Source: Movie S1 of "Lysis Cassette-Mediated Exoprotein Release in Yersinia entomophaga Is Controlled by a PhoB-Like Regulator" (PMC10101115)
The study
The authors examine how this bacterium regulates and releases its exoproteins, including a large insecticidal toxin complex. They focus on a phage-like gene cluster, the ALC (holA, pepB, rz, rz1; predicted holin, peptidase and two spanins), using mutants, inducible plasmids, reporters and transcriptomics.

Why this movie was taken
To watch individual cells after the cluster is artificially switched on. From the order of citation, the cells probably carry pAY-ALC-opt, an arabinose-inducible plasmid with the four genes recoded as non-overlapping reading frames; the exact plasmid variant and the host (Y. entomophaga MH96 or E. coli) are not stated for this file. Cells grown in LB to OD 1 were induced with 0.6% arabinose, placed on an agarose pad to limit movement, and imaged from within the first minute. Single panel, greyscale transmitted light, no fluorescent marker. No clock is printed; the related figure covers 20 min, but the movie's duration and frame interval are not given. Scale bar 10 µm.

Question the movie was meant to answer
What happens, if anything, to the appearance of individual cells after the cluster is induced, and when?

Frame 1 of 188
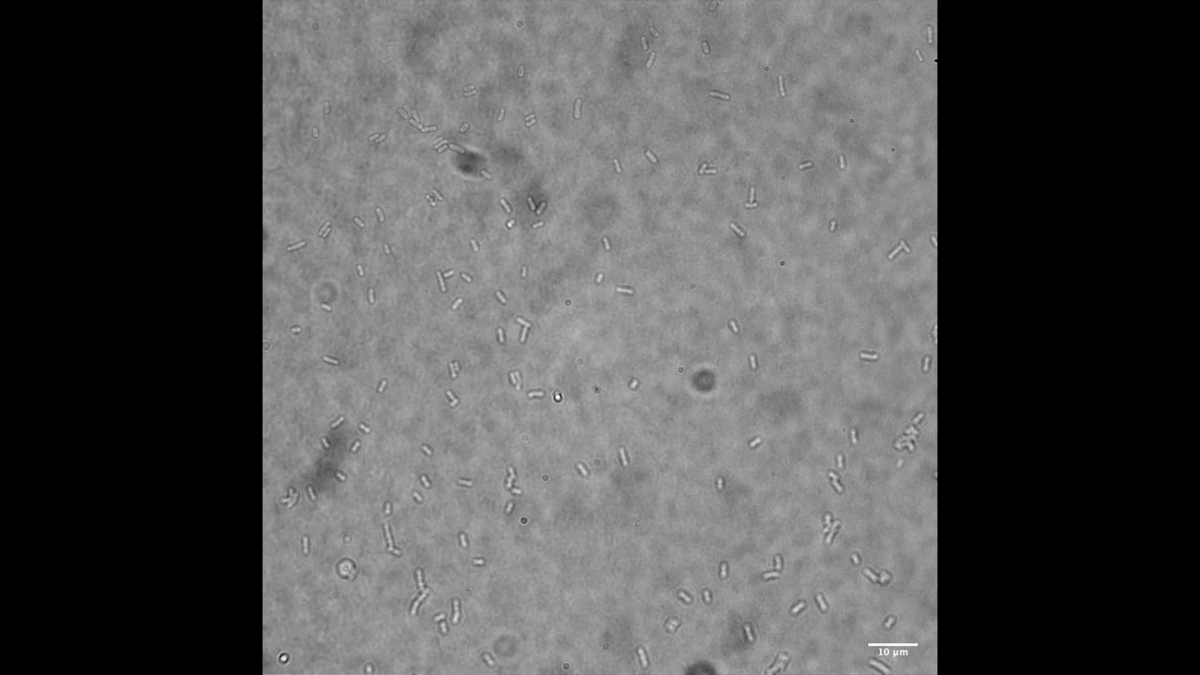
These rod-shaped Gram-negative bacteria, either *Y. entomophaga* or *E. coli*, have just been given arabinose to switch on the ALC, and they still look intact. Nearly all are straight rods about 2-3.5 µm long with sharp outlines. Some lie end to end or at angles in pairs, probably recent sisters that have not separated. The contrast is unlabelled and comes from the dense cytoplasm refracting light differently from the agarose, so a cell that loses its contents should fade.

The rod shape depends on a peptidoglycan wall, held between the inner and outer membranes, that resists turgor. In phages with similar genes, a holin accumulates in the inner membrane and abruptly opens holes, a peptidoglycan-cutting enzyme reaches the wall, and spanins then disrupt the outer membrane. HolA, PepB and Rz/Rz1 are predicted to fill these roles. The experiment asks whether they are enough to break cells open, and whether cells respond together or one by one.

Within the first minute, transcription and translation have probably barely begun, so intact rods are expected. A few rounded or irregular bodies, including one touching a rod, are already present. They may be cells damaged earlier or debris, and cannot be credited to induction.

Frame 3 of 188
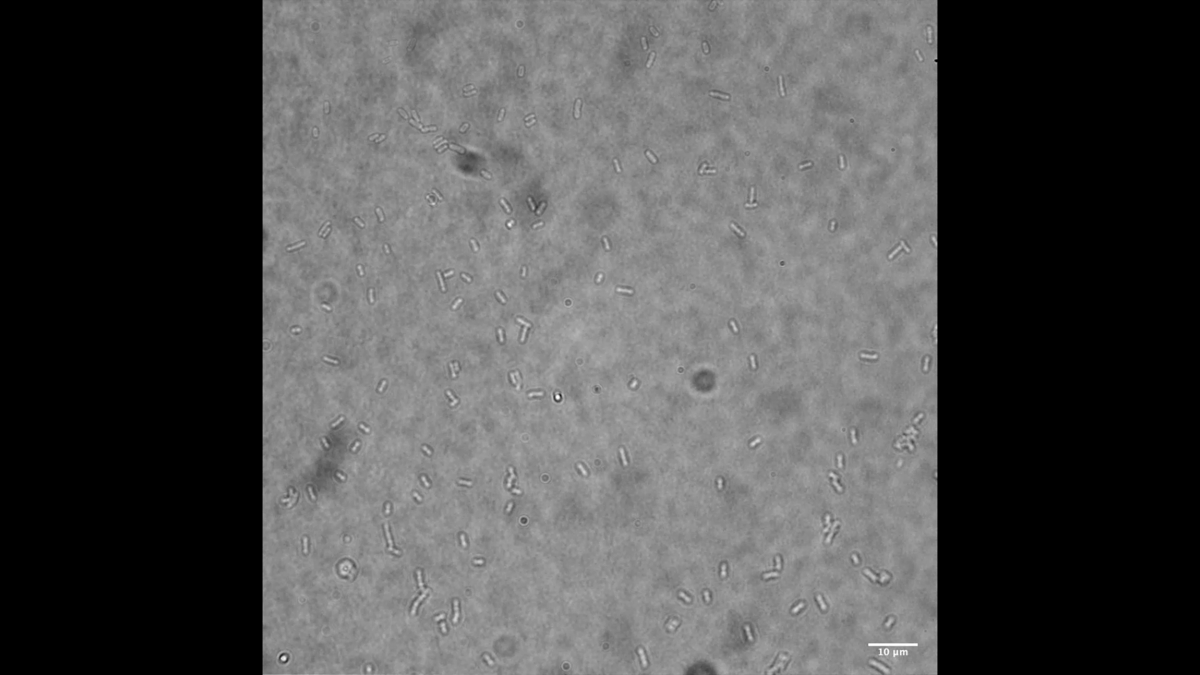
The cells have not visibly changed over these two frames. Every rod I can follow keeps its length, outline and contrast, including the touching pairs, so their envelopes still hold turgor and their cytoplasm has not leaked out detectably. None swims or drifts, as expected on the agarose pad, so a later change in shape or contrast can be assigned to a particular cell.

This quiet does not show that the ALC is off. Arabinose must first enter and activate the promoter, and in phages holins can then build up in the inner membrane without visible damage until they trigger. Transmitted light cannot separate these stages, and the interval, though not stated, is probably too short for either to finish. The rounded and irregular bodies are also unchanged, which fits older damage or debris rather than cells in the middle of lysing.

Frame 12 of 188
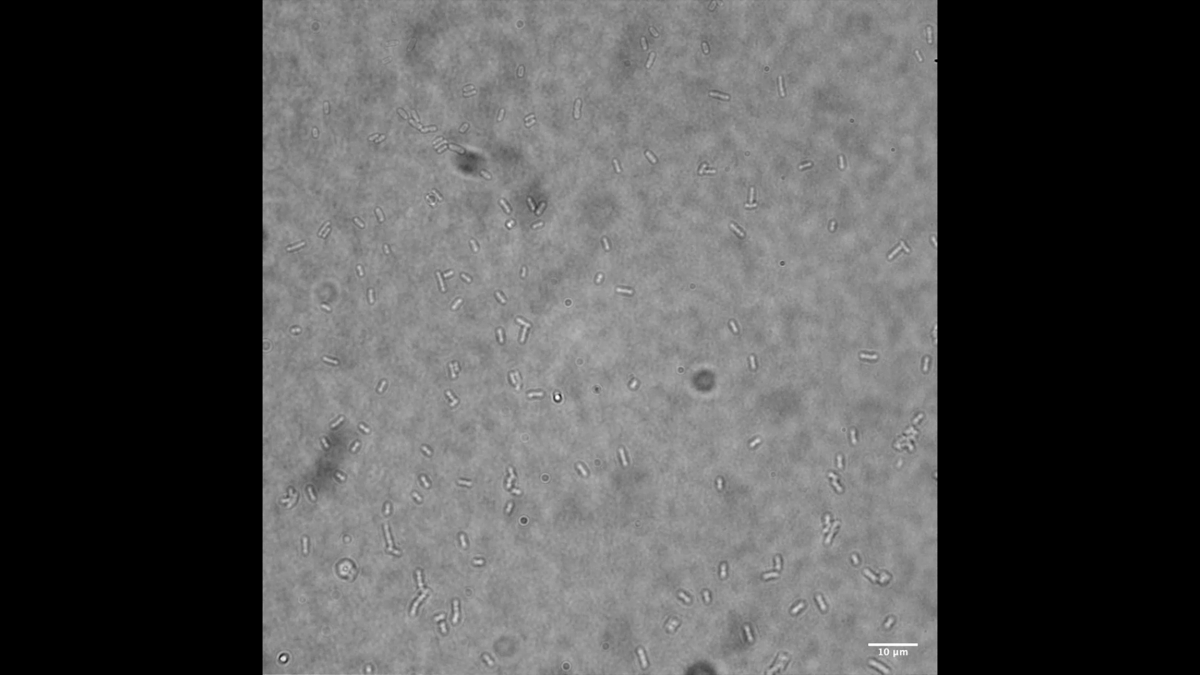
The bacteria are still in the lag between adding arabinose and any visible damage. Isolated rods, touching pairs and the cells in the larger clump all keep their outline and contrast, and none has rounded, bulged or faded, so no cell has lysed since the previous frame.

The rods have not measurably lengthened either, so little growth time has probably passed. If the movie spans the 20 min of the related figure at even spacing, which is not stated, this is only a little over a minute into the recording. That would be enough to begin transcribing the ALC, but probably too little to build up much HolA in the inner membrane. The lack of change therefore says nothing yet about whether the cluster can break cells; it only rules out an immediate effect of arabinose or of mounting on the pad on cell shape.

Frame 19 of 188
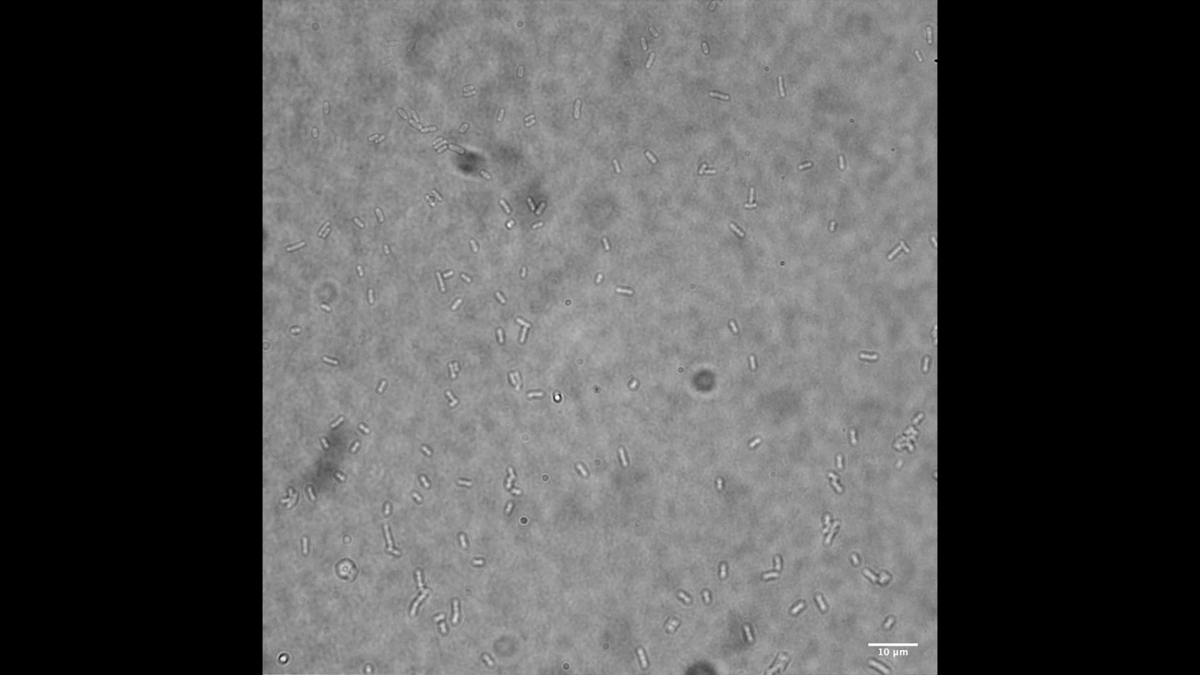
The bacteria remain in the silent phase before any visible effect of the ALC. Each rod I can follow, alone, in angled pairs or in the clumps, keeps its outline, length and contrast, so no envelope has visibly failed and no cell has emptied since the previous note.

If the movie evenly covers 20 min, which is not stated, the cells are now about two minutes into recording. The first HolA, PepB and spanin molecules may be being made, but this is a guess: neither promoter activity nor protein can be seen here. Because lysis of one cell would appear as sudden loss of contrast or shape, the absence of even a single early responder suggests that no cell has yet reached a lytic threshold, if the cluster has one. Slow, small leaks through the inner membrane could still escape detection.

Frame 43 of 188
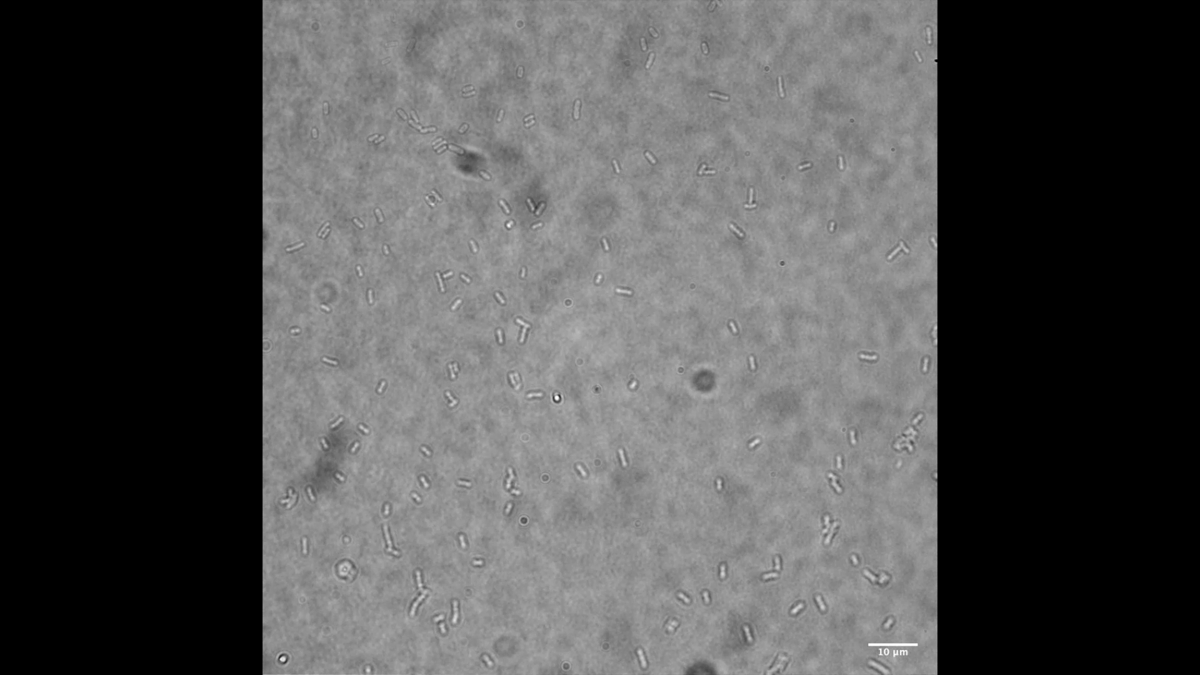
The bacteria are still intact, and the silent phase now spans nearly a quarter of the recording. Every rod I can follow, whether isolated, paired or clumped, keeps its outline and contrast throughout the interval. None bulges, rounds up or fades, so walls still contain turgor and no cell has visibly emptied.

If the movie evenly covers 20 min, which is not stated, this is roughly four and a half minutes in. By then the first ALC proteins have probably been made. In phages, holins accumulate harmlessly until a critical density, so intact cells fit HolA still below such a threshold. They fit equally well with slow arabinose uptake or weak early expression.

The rods show no clear lengthening either. Rapidly growing cells might have gained a few tenths of a micrometre by now, so growth on the pad may be slow, or less time may have passed than I assume.

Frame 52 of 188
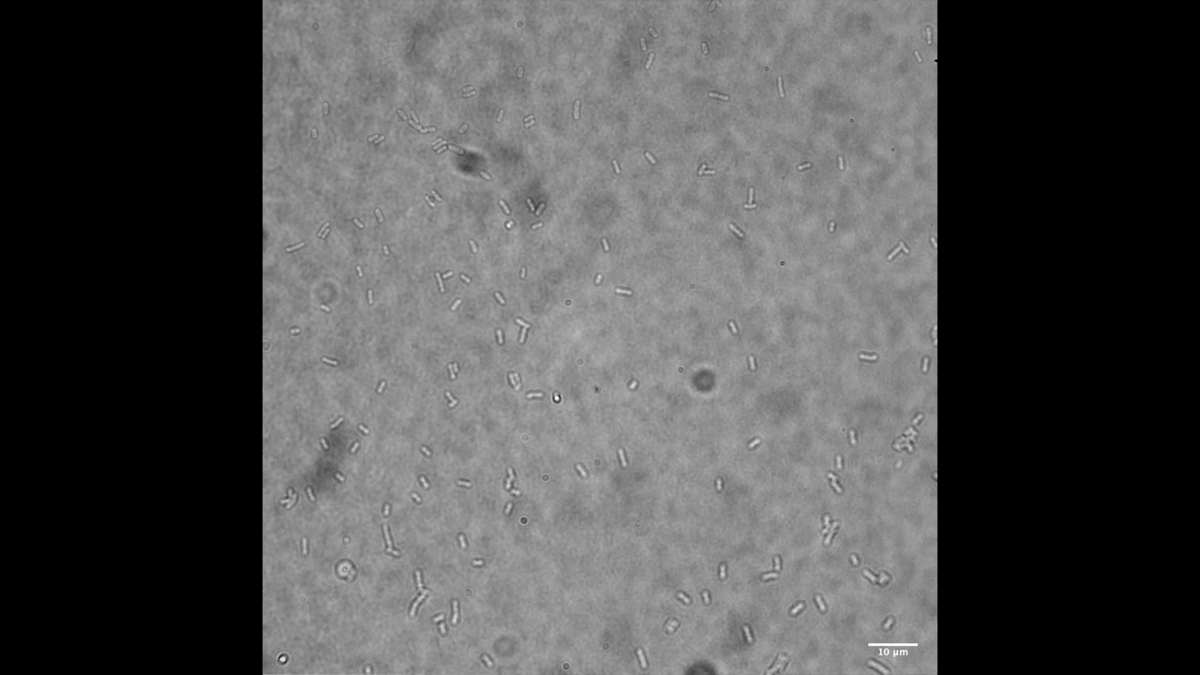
The bacteria have not visibly responded over these nine frames. Rods lying alone, in T- and V-shaped pairs and in clumps keep their length, outline and contrast, so none has visibly lost its wall or emptied its cytoplasm. The large rounded body and the other irregular ones also persist without swelling or collapsing, which again fits older damage rather than lysis in progress.

The silence is uniform across roughly 140 cells, and that bears on timing. In *E. coli* the arabinose promoter switches on at very different times from cell to cell when the sugar is scarce, because cells begin with different numbers of transporters. At 0.5%, close to the dose used here, one study found rapid, homogeneous induction with a median delay of 3.7 min [PMC3935871], whereas another strain given 1% needed much longer and varied widely [PMC3711423]. If the faster case applies and the movie spans 20 min, many cells may already be making ALC proteins, yet none shows damage. Either the proteins are still below an effective level, or too little time has passed; unlabelled images cannot separate these.

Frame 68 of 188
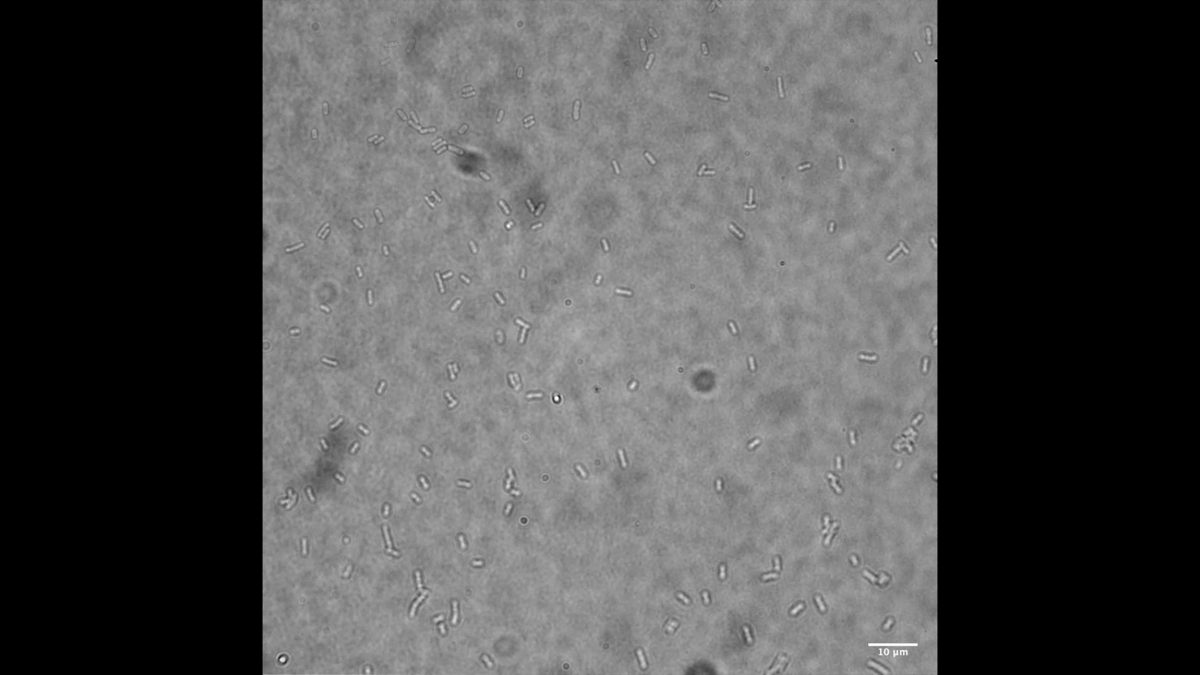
The silent phase has ended for at least one bacterium. Just beside a T-shaped pair, an isolated rod that was sharp in the previous note is now a pale, wider oval in the same place. It begins to pale first, around frames 60 to 64, and then widens by about a fifth within two frames, which suggests that some dense cytoplasm leaked out before the wall stopped holding the rod shape. Swelling alone would also dilute the contents, so part of the fading may be expansion. The order fits HolA breaching the inner membrane and PepB, its predicted peptidase, weakening the peptidoglycan, though a single cell cannot prove ALC-driven lysis.

At almost the same moment the large rounded body, unchanged in size until then, collapses from one frame to the next and leaves a pale, short rod-like remnant. It was therefore probably not inert debris but a wall-weakened cell or vesicle still enclosed by membrane, perhaps with a rod attached, which burst. Because it was rounded before, its link to induction is uncertain.

Nearly all other rods remain sharp, so failure begins in individual cells rather than together, probably reflecting uneven expression or sensitivity. Under the assumed 20 min spacing, this is about seven minutes in.

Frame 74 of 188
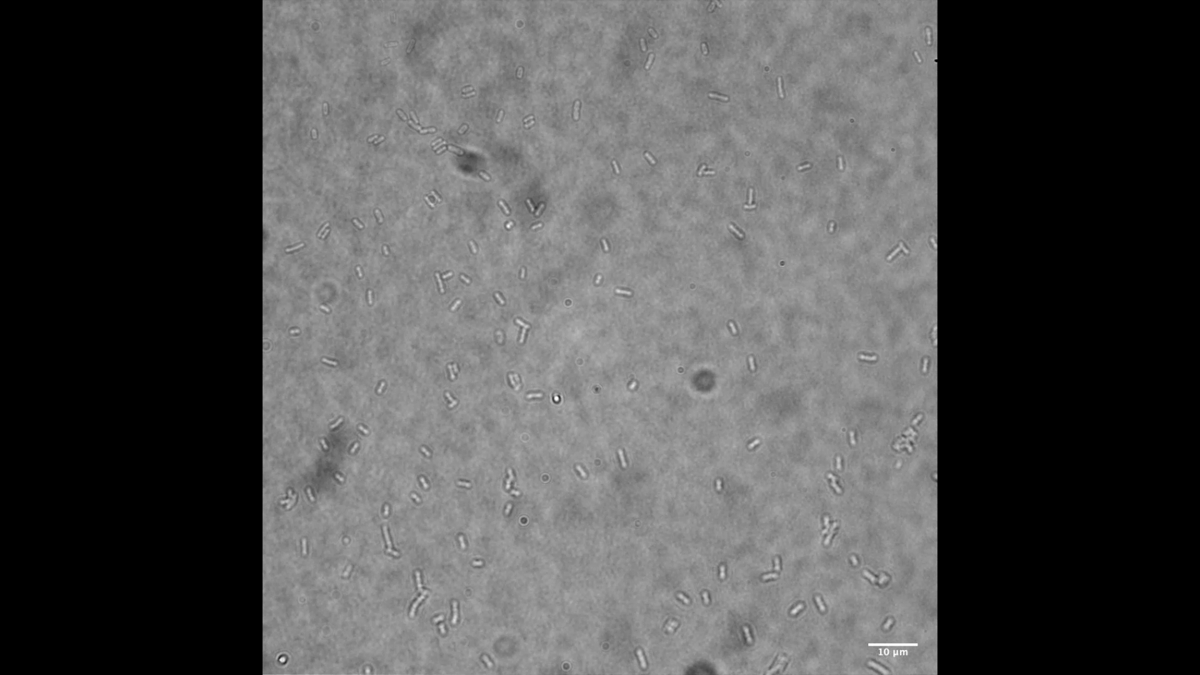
No further bacterium visibly fails over these six frames, so the first loss of contents has not set off a wave among its neighbours. Beside the T-shaped pair, the pale oval persists at about the same size and contrast, while both rods of that pair stay sharp. Its main loss of dense material therefore seems to be over, yet some envelope remains as a ghost. That fits a cell breached by HolA whose wall or outer membrane has not fully come apart, although the movie cannot show which layer persists or whether the spanins have acted. The rod-like remnant of the collapsed round body is also stable.

All other rods I can follow keep their outline and contrast. Under the assumed 20 min spacing, the interval is only about 40 s, so other cells may still be accumulating ALC proteins, or may be expressing them too weakly to cause damage.

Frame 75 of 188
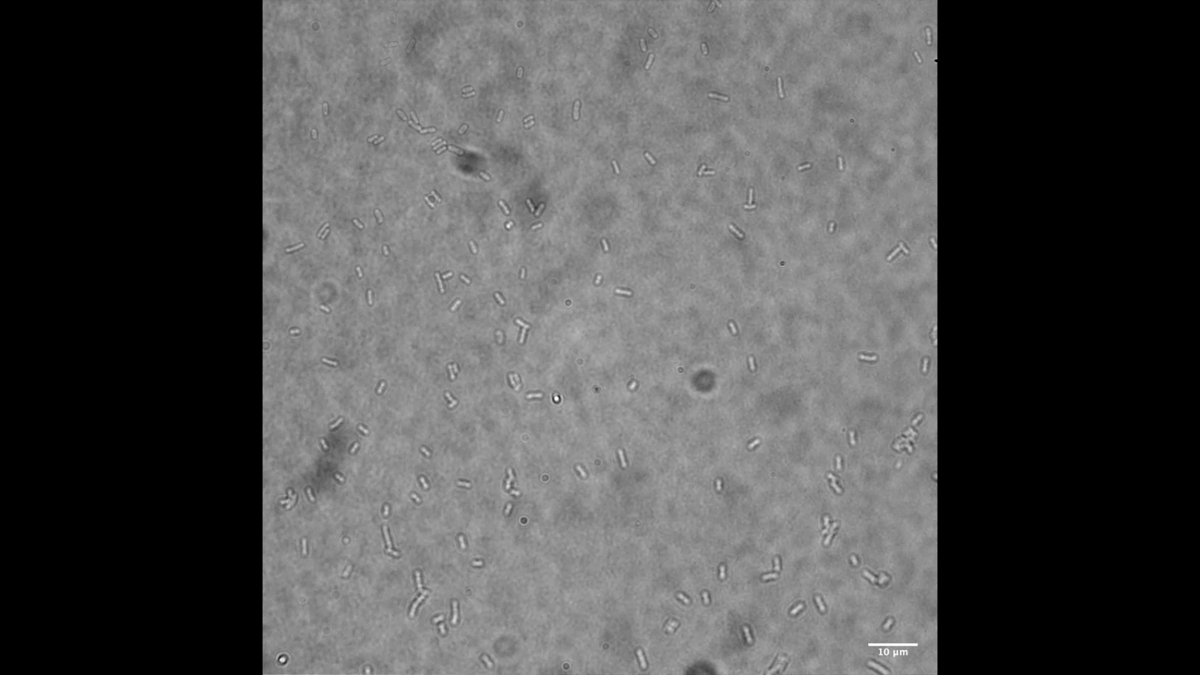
The bacteria did not visibly change over this single frame, about six seconds if the recording evenly covers 20 min. Rods lying alone and in T- and V-shaped pairs keep their outline and contrast, so no further cell has detectably lost its cytoplasm or rod shape. The pale ghost beside the T-shaped pair also persists without fading further.

So brief a quiet interval says little about how many cells are expressing the ALC. It fits failures that are still rare and scattered, with most cells probably below whatever level of HolA and PepB is needed for visible damage.

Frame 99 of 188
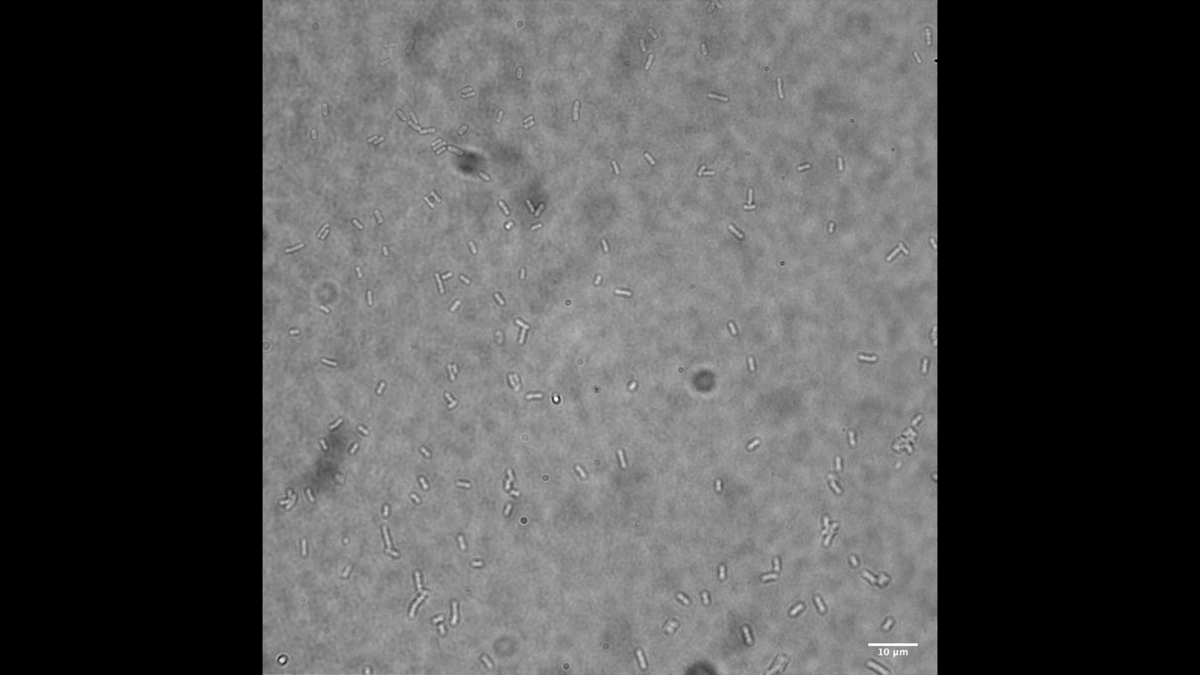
At least one more bacterium has probably failed while almost all the others remain intact, so damage still strikes single cells rather than spreading. Within the loose group of rods around the diffuse dark patch, one that was compact and sharp is now a pale, wider body in the same place. As with the first ghost, this suggests loss of dense cytoplasm and a wall that no longer holds a narrow rod, as expected if HolA and PepB act together. Its neighbours keep their outlines, which argues against a general effect of the pad.

The earlier ghost beside the T-shaped pair persists, so some envelope survives long after the contents escape; spanin action, if any, has not dispersed it. Other rods neither fade nor clearly lengthen. Under the assumed 20 min spacing, this is about ten and a half minutes in. Such rarity could reflect uneven arabinose induction or a high lytic threshold, and with so few failures some background cell death remains possible.

